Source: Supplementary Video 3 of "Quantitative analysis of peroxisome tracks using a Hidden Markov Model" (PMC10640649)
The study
The authors film peroxisomes in living human HEK 293 cells and track them one by one, to describe how they move in the cytosol and how this depends on microtubules. They compare untreated cells, cells treated with Nocodazole (which breaks up microtubules) and cells lacking the PEX14 gene.

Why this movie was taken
It is the example for the PEX14-knockout condition; this is inferred from the order of the videos in the text, as the caption gives no condition. PEX14 is a peroxisomal membrane protein needed for matrix protein import and reported to bind tubulin. The bright spots are peroxisomes labelled with eGFP-PEX26, a membrane protein that also marks import-deficient, "empty" peroxisomes. Single panel, greyscale, two-dimensional spinning disc fluorescence. The study recorded 10 frames/s for 5 min (90 ms exposure); whether this file shows the whole recording, and its playback speed, are not stated. Many file frames are repeats. No clock or scale bar.

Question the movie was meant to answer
How do individual peroxisomes move in cells without PEX14, and does the movement of any one peroxisome change over time?

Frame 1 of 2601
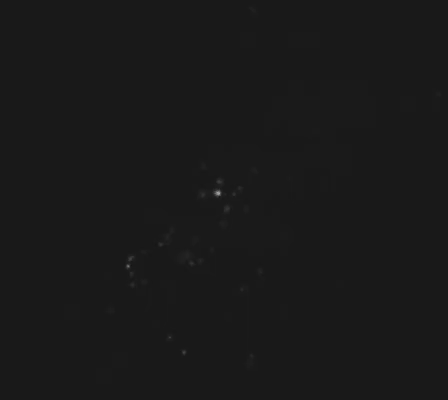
Each spot is probably one peroxisome, or a tight cluster, in HEK 293 cells taken to lack PEX14, with eGFP-PEX26 marking the membrane. PEX26 normally anchors the PEX1-PEX6 complex that recycles import receptors, while PEX14 helps dock receptors carrying matrix enzymes. Without PEX14, the membrane persists but the organelle stays largely empty of those enzymes, so a membrane marker is needed to see it.

In other mammalian cells, most peroxisomes jiggle within a small patch of cytoplasm, and a minority make fast, directed runs along microtubules, driven by kinesin and dynein. Because PEX14 is reported to bind tubulin, the knockout tests whether peroxisomes still make such runs without it, and whether one organelle switches between modes.

At the start, a few dozen sparse peroxisomes are discernible, unevenly distributed: a loose group surrounds one exceptionally bright spot, and others line up in a curved row. The bright one may be an enlarged peroxisome, an unresolved cluster or one rich in PEX26; fainter, blurred ones may simply lie out of focus. The row could follow a cell edge, nucleus or microtubule, but none is labelled. A single frame cannot show which peroxisomes are moving.

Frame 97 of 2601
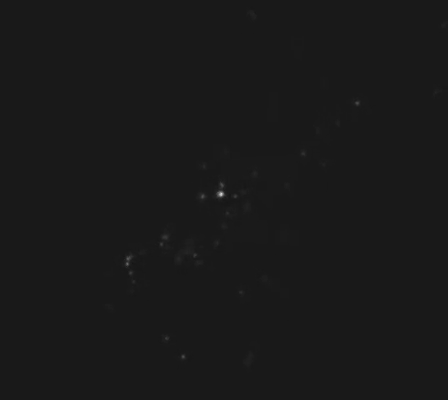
Most peroxisomes stay in their own neighbourhoods and jitter, as expected for organelles confined by crowded cytoplasm or loosely tethered to cytoskeleton or ER. The brightest one shifts only slightly, the isolated pair far below it keeps its arrangement, and the curved row largely holds its shape. That persistence suggests the row follows some lasting cell structure, though which one remains unknown.

The peroxisome just below the brightest sharpens, slides away by about half the distance between the brightest one and its side neighbour, then fades, and the row's lowest members dim, so some probably drift through the thin optical section. A sparse diagonal string of peroxisomes becomes visible beyond the bright group. Its members were probably there from the start, because heavy compression first smears that region into flat patches that hide faint spots. Its outermost member wanders, dims and returns nearby, which fits an organelle moving in and out of focus.

No peroxisome can be followed here through a clear long, directed run. This short stretch cannot show that PEX14 loss is the reason, because such runs are infrequent in normal cells too.

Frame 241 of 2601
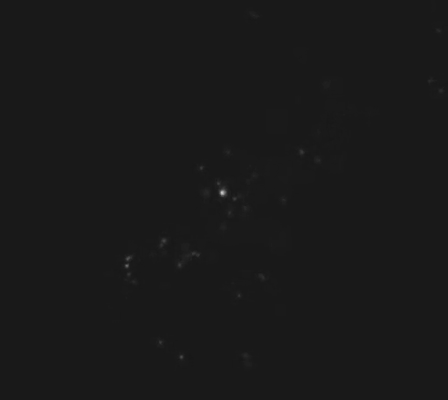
Confined jiggling still dominates, but neighbouring peroxisomes now differ in how they move. In the isolated pair, one member creeps outward in small steps that mostly add up, then nearly stalls, while its partner hops back and forth without net progress. Slow drift of the surrounding cytoplasm or ER could carry the first; a weak or intermittent motor pull is possible, but the motion is too slow and short to identify a microtubule run. The earlier note that this pair keeps its arrangement holds only loosely.

The curved row barely changes, so its peroxisomes are probably held more firmly or sit in a tighter space than the loose group beside it, which rearranges repeatedly within the same small area.

The brightest peroxisome's side neighbour fades and spreads, as expected if it leaves the focal plane; bleaching alone would not broaden it. The outermost member of the diagonal string vanishes early and stays gone, so either defocus or rapid departure is possible. Late on, a sharp peroxisome appears on the string's outer side and moves inward toward its base in several large steps, covering roughly one and a half times the gap between the brightest one and its side neighbour. A short motor-driven run could do this, but so could wandering of an organelle that is not tethered.

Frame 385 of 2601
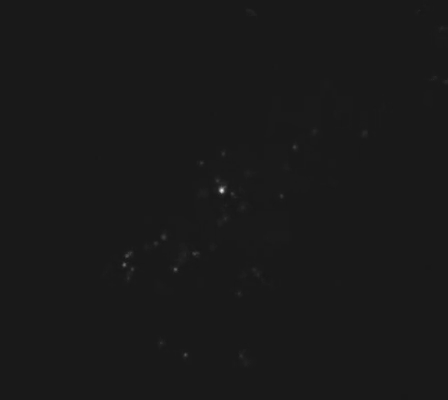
A few peroxisomes now change position far more than the confined majority. On the outer side of the diagonal string, one probably moves outward in uneven steps, wandering near the string's base, dimming, and then appearing farther out, until it lies nearly five times as far from its start as the brightest peroxisome lies from its side neighbour. It then comes part of the way back. If this is one organelle, it could be making intermittent motor-driven excursions with a reversal, or wandering free of a tether; the gaps also leave room for different peroxisomes crossing focus.

In the loose group, the lower peroxisome first moves toward its neighbours, then creeps steadily away, so its motion changes character. Nearby, two nearly touching peroxisomes drift apart; they were already resolvable, so this is not evidence of fission.

The brightest peroxisome's side neighbour sharpens in place for a while, then blurs again, supporting movement through the focal plane over bleaching. The curved row is less fixed than I suggested: its upper members hold while its lower ones rearrange, so any anchoring is probably local to each organelle.

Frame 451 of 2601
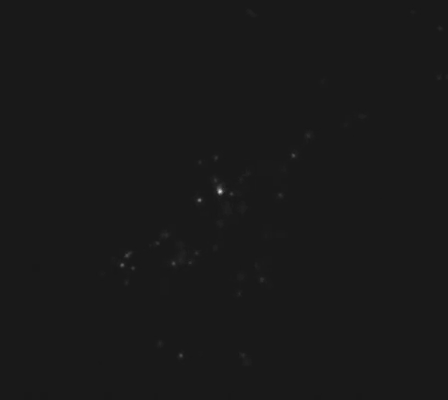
Individual peroxisomes change pace over short times while most remain confined. Above the brightest one, a small peroxisome drifts steadily toward its neighbour and then stalls; the neighbour hardly moves, so drift of the whole cell is unlikely. A weak motor pull or local cytoplasmic or ER movement could explain it.

The brightest peroxisome's side neighbour sharpens, blurs and sharpens again, finishing slightly displaced. This strengthens the focus explanation and suggests that it wanders within a small volume rather than leaving.

In the loose group, two nearly touching peroxisomes hold together for most of the interval, then become clearly separate, one shifting toward the lower member. They were partly resolved beforehand, so loss of contact or independent motion fits better than fission.

The outermost spot on the diagonal string advances, falls back and shifts sideways, making a sustained outward run less likely, although its identity remains uncertain. The curved row largely holds.

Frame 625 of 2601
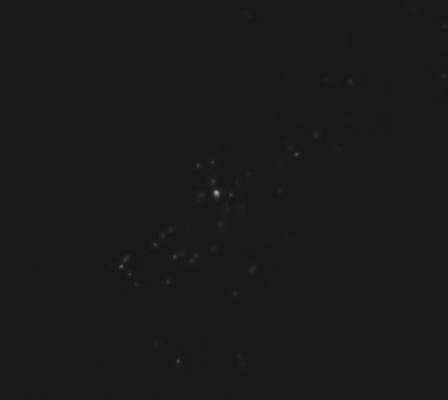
Neighbouring peroxisomes now meet and part repeatedly while staying within their own small territories. In the loose group, two close until they touch or merge into one spot and separate again several times. Independent motion fits this better than fusion or fission. To the side of that group, two fainter ones converge and remain an elongated, unresolved patch that changes orientation; close contact or overlap in depth could explain it.

The brightest peroxisome and several above it shift slightly the same way, by unequal amounts, whereas one on the diagonal string moves slightly the opposite way. Local cytoplasm or ER probably carries part of the first group, so some slow displacement need not involve motors.

The brightest one's side neighbour stays sharp at first, blurs before the middle of the interval, and sharpens only briefly near the end, so it spends longer out of focus. Beyond the string, a spot lingers, fades, then appears farther along. A brief microtubule run is possible, but the fading leaves its identity uncertain. The curved row's lower members rearrange again, supporting local rather than shared anchoring.

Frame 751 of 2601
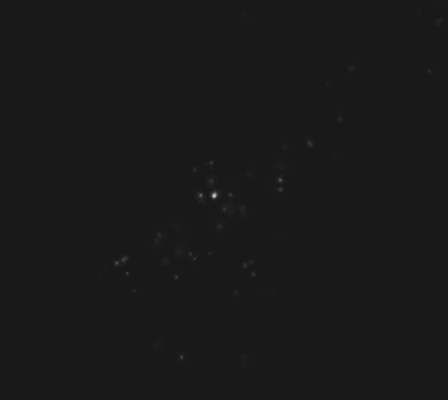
One peroxisome in the diagonal string makes the clearest directed run so far. It first jitters near its starting place, then moves inward, toward the bright group, by about two spacings (taking the brightest peroxisome and its side neighbour as one spacing) within ten file frames. It is caught once on the way, still sharp and equally bright, so this is one organelle moving rather than two crossing focus. It then stalls beside a fainter peroxisome that was already there. Such a burst between rests fits a short, motor-driven run along a microtubule, though no track is labelled. It shows that one organelle can switch modes and, if this is the knockout, suggests that PEX14 is not strictly required; motor and track polarity remain unknown.

The brightest one's side neighbour snaps back into focus, so it had probably stayed nearby in depth. Beside the loose group, the elongated patch resolves into two peroxisomes while a third sharpens and approaches, supporting overlap rather than fusion. In the curved row, one member shifts outward and the lowest moves away, while others barely move.

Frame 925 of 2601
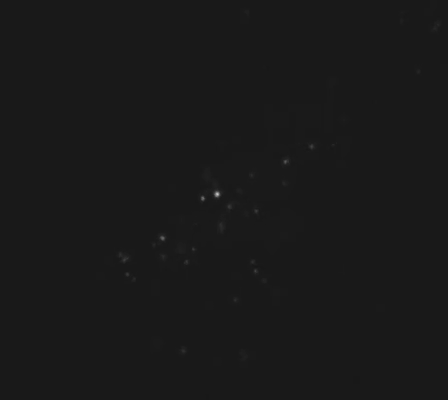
The peroxisome that made the earlier inward run now reverses and travels back outward along the diagonal string. It leaves its faint companion in uneven steps: it advances by nearly one spacing, falls back almost to where it began, then gains ground again, hesitates, and makes a further advance. Its net shift slightly exceeds one spacing, while its companion moves only about half as far and the next string member stays near its place, so drift of the whole cell cannot explain it. Intermittent or opposing motors are plausible, and this peroxisome probably switches between pausing and moving, but the microtubule is unseen and the large backward step leaves room for wandering.

The peroxisomes just above the brightest one blur into haze while it and its side neighbour remain sharp, so local cytoplasm probably shifts in depth.

In the loose group below, two peroxisomes overlap and separate again in a new arrangement, favouring passing contact over fusion. The third moves away, mostly in one burst, then stalls. The curved row's lowest member creeps toward its neighbour, again supporting local anchoring.

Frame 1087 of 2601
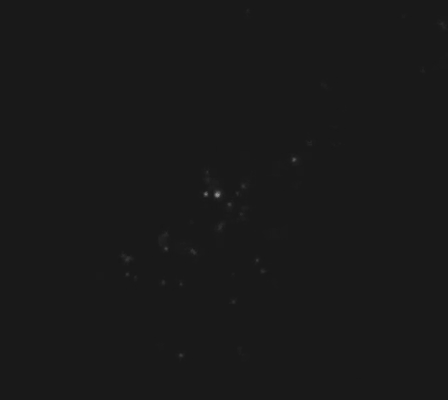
Peroxisomes around the brightest one now shift in different directions and at different moments, so independent local movement outweighs drift of the whole cell. The earlier traveller on the diagonal string wanders in place, steps outward, then almost stalls, gaining only about half a spacing; this again looks intermittent, but is too short to establish motor transport.

On the string's side of the brightest peroxisome, a fainter one creeps inward by roughly one spacing. Late on, another faint one appears to jump inward by a similar distance. Opposing movement along the same region would fit microtubule motors pulling either way, though both are dim enough that their identities are uncertain.

In the loose group, a lower peroxisome moves toward the brightest member, mainly mid-interval, then stalls; that member later blurs into haze without fusing visibly. Meanwhile, one above the brightest peroxisome sharpens from haze, supporting the earlier focus interpretation. The side neighbour edges closer to the brightest peroxisome but remains separate.

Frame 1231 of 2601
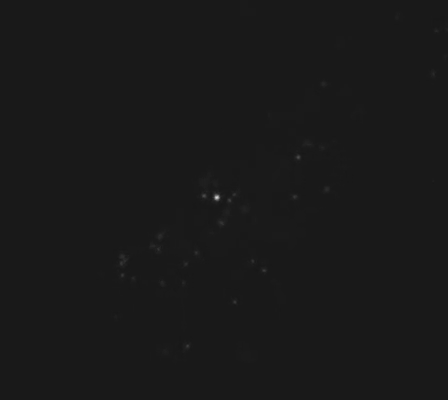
One peroxisome now moves much more freely than its neighbours. It comes into focus beyond the diagonal string, first shifts farther out, dims briefly, then works its way inward past the outer side of the earlier traveller, finishing between four and five spacings from its farthest point. The path is irregular, with several backward steps, so only about half of the distance it covers counts as progress. Its jumps between views five file frames apart are about 0.4 of a spacing, whereas most peroxisomes shift less than a tenth. Intermittent pulls by opposing microtubule motors fit, but an untethered organelle wandering in open cytoplasm could also drift this far. The traveller only jitters, so flow of the whole region is unlikely. This weakly supports directed transport, and the short run seen earlier remains the clearer case.

Other peroxisomes make reversible excursions. Below the loose group, one approaches its neighbour, nearly touches it, then returns almost to its starting place. Nearby, an elongated patch resolves into two peroxisomes that close up again before separating, favouring contact over fission.

The brightest peroxisome sharpens while its side neighbour dims and their gap widens, so they probably move partly independently in depth.

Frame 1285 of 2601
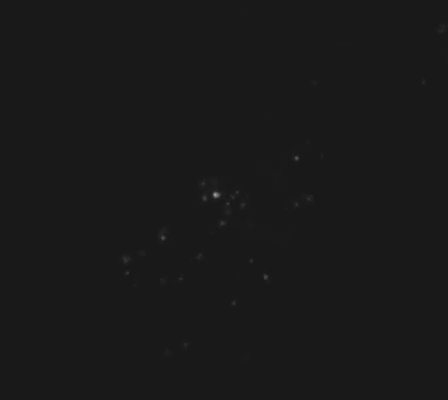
The peroxisome that wandered inward from beyond the diagonal string keeps moving in large, irregular steps, and does not slow. It swings out and back, closes on a slower neighbour, blurs, then a spot appears close on the neighbour's far side before one lies on its outer side again. Its identity across those last steps is uncertain. Steps at least as large as before, with little net progress, fit a poorly tethered organelle or motors pulling alternately in opposite directions; they do not show that it has switched from one mode to another.

The brightest peroxisome dims and broadens into a lopsided shape whose long axis turns. A second peroxisome overlapping it is likely, supporting an unresolved cluster, though a tumbling elongated organelle or slight defocus could look similar. Above its side neighbour, one sharpens out of haze, again suggesting movement in depth.

Below the loose group, one of two separate peroxisomes stays put, then closes on its partner late until they overlap; contact, rather than fusion, is enough to explain this. In a nearby pair, the outer member gains about half a spacing outward while its partner hardly moves.

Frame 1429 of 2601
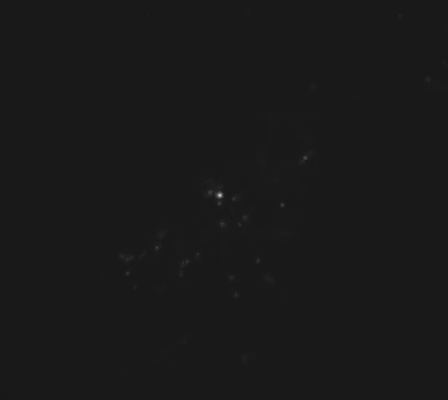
Contacts between peroxisomes keep proving reversible. Below the loose group, the overlapping pair first elongates, then separates. One member stays back while the other moves toward a third peroxisome, but their last close approach ends with only one clearly visible. Nearby, two others coincide as one brighter spot midway, then part, favouring passing contact over fusion or fission.

The brightest peroxisome turns compact and round early and stays so. No distinct partner emerges, so the earlier lopsided shape may have been defocus as easily as a second organelle. Its side neighbour closes in until midway, then dims, and another creeps in from below; both remain separate.

The diagonal string's earlier traveller gains under one spacing outward in small steps, without a fast run. The far-wandering peroxisome probably swings back out by more than one spacing, returns past its slower neighbour and continues inward before fading near the middle of the interval, so its net direction changes repeatedly. The neighbour also blurs, and a sharp peroxisome appears farther inward late; this is probably the neighbour returning to focus, though a different one could have arrived.

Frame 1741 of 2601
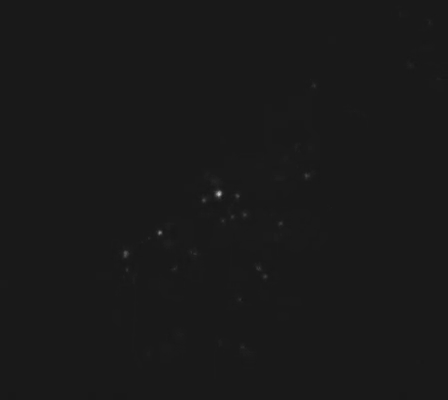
A close neighbour touches the brightest peroxisome, parts from it and touches again, several times. Each contact turns the bright one elongated, and each parting leaves it round with the neighbour still on the side it came from, finally moving away obliquely below. The visible approaches favour overlap, rather than defocus, for these lopsided phases, and the repeated returns suggest confinement in a shared small space or a loose link. A different, fainter peroxisome just beneath stays near while this happens.

Toward the curved row, two peroxisomes resolve side by side, then give way to one brighter, compact spot that persists to the end. Stable overlap or one leaving focus while the other sharpens would explain it; fusion is not needed.

A lone peroxisome between the loose group and the diagonal string creeps slowly downward, then takes a larger last step while the loose group's lower members shift little, so a local pull is plausible. Beyond it, another appears early, wanders back and forth by more than one spacing and fades, again moving far more freely than its neighbours. The string's brightest member fades before a spot reappears lower down; its identity is lost. No long run can be traced here.

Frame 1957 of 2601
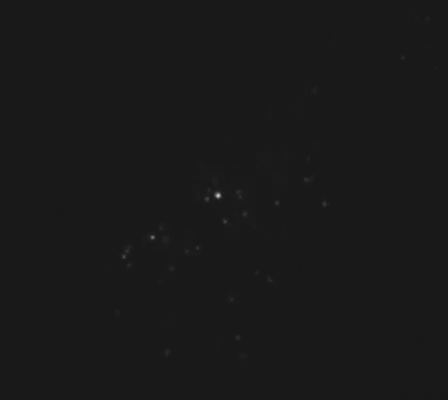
Peroxisomes can also reverse their net direction. The lone one between the loose group and the diagonal string, last seen creeping downward, quickly moves back up by almost one spacing, then nearly stalls. The brightest peroxisome hardly shifts, so a local pull is likelier than drift of the whole cell; opposing motors or recoil of a tether could each do this. Below the string, a mobile peroxisome is in view from about the middle of the interval. It wanders irregularly in steps of up to one spacing, then late makes one outward excursion of about two spacings and starts back. A short motor pull could explain that last step, but large moves in every direction also fit an organelle that is barely tethered.

Contacts keep changing. Beneath the brightest peroxisome, two members converge early into one elongated, then compact spot that lasts, so overlap or association is more persistent here, and fusion cannot be tested. Its neighbour on the string side resolves into two, and an elongated patch in the curved row separates late; earlier overlap explains both without fission.

Near that patch, the row's brightest member creeps outward, mostly late, again suggesting local anchoring.

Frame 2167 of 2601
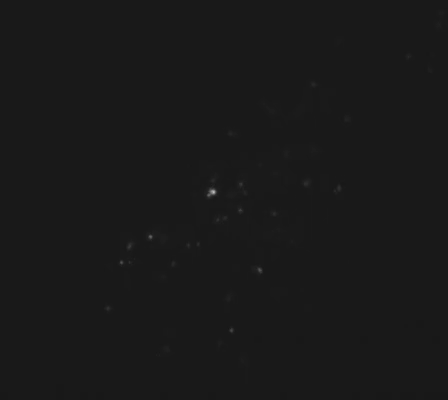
Peroxisomes that seemed durably associated come apart, while others make new contacts. Beneath the brightest peroxisome, the compact spot left by an earlier convergence elongates, then resolves into two. The persistence I noted there was therefore temporary, and overlap or passing contact explains it without fusion and fission. Well below, two faint peroxisomes converge, part slightly, then coincide as one brighter spot.

The brightest peroxisome and its side neighbour keep an almost constant gap for most of the interval, then abruptly close until they touch, both shifting toward each other. They remain distinguishable. Brief motor pulls or local cytoplasmic or ER movement could cause this, so contact need not mean attraction.

In the curved row, an outer member steps away while one above it shifts the opposite way, mainly midway; the row's brightest member hardly moves, again favouring local forces. The lone peroxisome toward the diagonal string fades and reappears nearby, consistent with defocus. No long run can be traced.

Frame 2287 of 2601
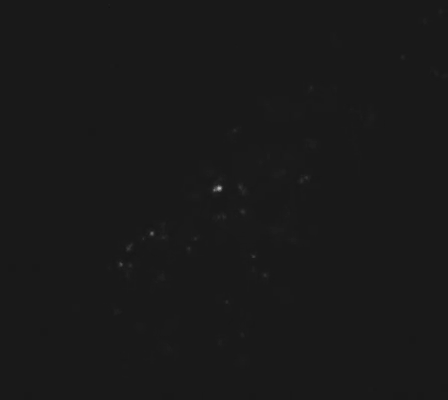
A peroxisome now leaves its partner under a force acting on it alone. The bright spot well below the brightest peroxisome, probably the pair that last coincided, splits into two. The member on the brightest one's side travels steadily away during the first half, then nearly stalls, while its partner barely moves. Overlap followed by independent motion explains this without fission, and a weak motor pull is plausible.

Between the curved row and the loose group, two faint peroxisomes converge, part, nearly merge and part again, so such contacts can recur between neighbours. The brightest peroxisome and its side neighbour instead stay touching while shifting slightly together, so local cytoplasm or ER may carry both, or they may be tethered.

Beside the diagonal string's outer part, one spot appears to jump outward midway as another advances more slowly, then both blur. A short run is possible, but identities are uncertain. Near the row's brightest member, a peroxisome enters focus, creeps away, then turns back and dims.

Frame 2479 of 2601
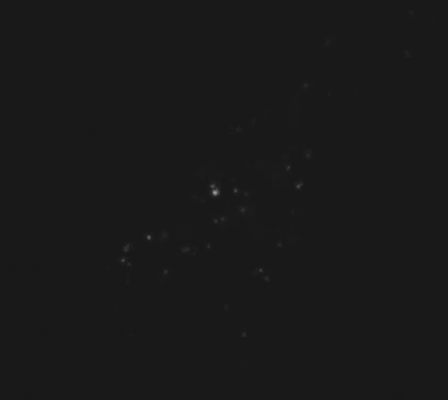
Peroxisomes can approach, leave and re-approach the same neighbour. Of the two that split well below the brightest peroxisome, the one that travelled away now turns back, closes most of the gap in the middle of the interval, then stalls close to its partner. The partner moves little, so a force on the returning one is likelier than flow carrying both. Opposing motors or an elastic tether could reverse it.

The brightest peroxisome and its side neighbour do not stay locked together. The neighbour swings from below-side to above while their gap opens, narrows, opens and closes again. My suggestion that they are tethered now holds only loosely; jostling in a shared small space is enough.

In the curved row, the lowest bright member creeps upward and falls back, while the brightest member holds and then steps slightly outward late, again suggesting local confinement. Beyond the diagonal string, two peroxisomes shift in large steps, one of them more than a spacing away and back, and at least one stays intermittently visible until late. Weak tethering or alternating motor pulls could explain this, but identities are lost when they blur, and no directed path is traceable.

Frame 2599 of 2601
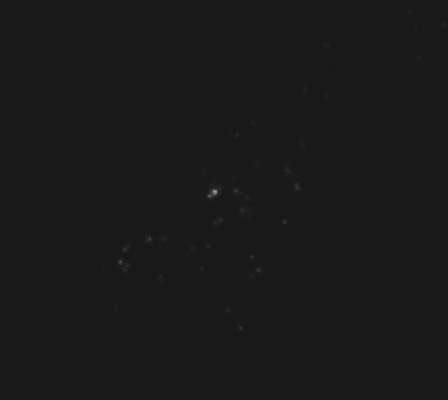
Two peroxisomes now travel the same way at unequal speeds, so a shared push and an individual pull may act together. In the pair well below the brightest peroxisome, the earlier traveller first closes further on its partner. Both then shift toward the brightest one's side, the traveller moving nearly twice as far before it almost stalls, while the brightest peroxisome hardly moves. Local flow could carry both, with a weak motor pull on the leader, though neither is proven.

Farther out, beneath the diagonal string's base, a peroxisome sharpens into view, lingers, then moves inward in one burst and nearly stalls, again suggesting a brief pull.

The brightest peroxisome's side neighbour swings back from above to below-side, with a variable gap, supporting jostling over rigid attachment. The curved row's lowest bright member makes a small excursion and returns.

As the movie ends, most peroxisomes remain locally confined, but individual ones probably change modes. If this is the knockout, occasional directed movement persists without PEX14; its frequency needs comparison with untreated cells.

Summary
In HEK 293 cells, here taken to lack PEX14, eGFP-PEX26 shows peroxisomal membranes even if few matrix enzymes are imported. In other mammalian cells, most peroxisomes jiggle locally, while kinesin and dynein carry a few along microtubules. This movie fits that pattern. Times are frame numbers, because playback speed is unknown; one spacing is the gap between the brightest peroxisome and its side neighbour.

From frame 1 to 2599, the brightest peroxisome stays within about one spacing of its starting place, and the curved row keeps its general position while its members rearrange. A diagonal string becomes visible by about frame 97, probably because compression hides it at first. One of its peroxisomes runs inward by about two spacings between 721 and 731, rests, then moves unevenly back outward by 925. On the string's outer side, a few peroxisomes wander in unusually large, irregular steps; one goes outward and partly back (241–385), and another drifts inward from 1136 to about 1356 with repeated reversals. Elsewhere movement is mostly short bursts, reversals and passing contacts: a split pair parts by 2287, and one member returns by 2479. Local cytoplasm or ER probably carries some neighbours together.

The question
The movie answers this partly. Most peroxisomes move within small territories, a few wander widely, and directed bursts are rare. Individual movement does change over time: the string's traveller jitters, runs, pauses and turns back (625–925), and one member of a pair probably leaves, stalls and returns (2167–2479). The inward run at 721–731 is the strongest evidence for directed transport, because the organelle is caught in transit; the longer inward drift (1136–1356) is too irregular to separate from wandering. If this is the knockout, PEX14 is probably not strictly required for directed movement. In PEX14-deficient human fibroblasts, about 3.4% of peroxisomes still moved fast, against 4.5% in controls (PMC5888202). One movie, without visible microtubules or a scale, cannot show whether frequency or speed is altered here.

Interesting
First, peroxisomes repeatedly touch and separate (for example 1429–1741 and 1957–2287). Contact is likely, but overlap in depth could mimic it. It could reflect chance crowding or weak tethering. Fast three-dimensional imaging with two-colour photoconversion would separate overlap, contact and membrane exchange; comparing contact durations with simulated random motion would test tethering.

Second, peroxisomes are far sparser here than in the study's other two movies, and one stays far brighter than the rest and barely travels (1–2599). Fewer and often enlarged "ghosts" are known from PEX14-deficient fibroblasts (PMC5888202), so both would fit the knockout, although fields and display differ. The bright one may be enlarged, clustered or PEX26-rich. Super-resolution or correlative electron microscopy, with endogenous PMP70 staining, would distinguish these; tracking many organelles would test whether size limits mobility.

Third, the widest movements recur on the outer side of the diagonal string (217–385, 1116–1356, 1856–1957, 2296–2440), in both directions, whereas the row's peroxisomes stay confined. A region with few tethers, or a microtubule-rich corridor with opposing motors, are both moderate guesses; an anchoring site at the row is weaker. Imaging microtubules and ER together, then adding Nocodazole, would test these.

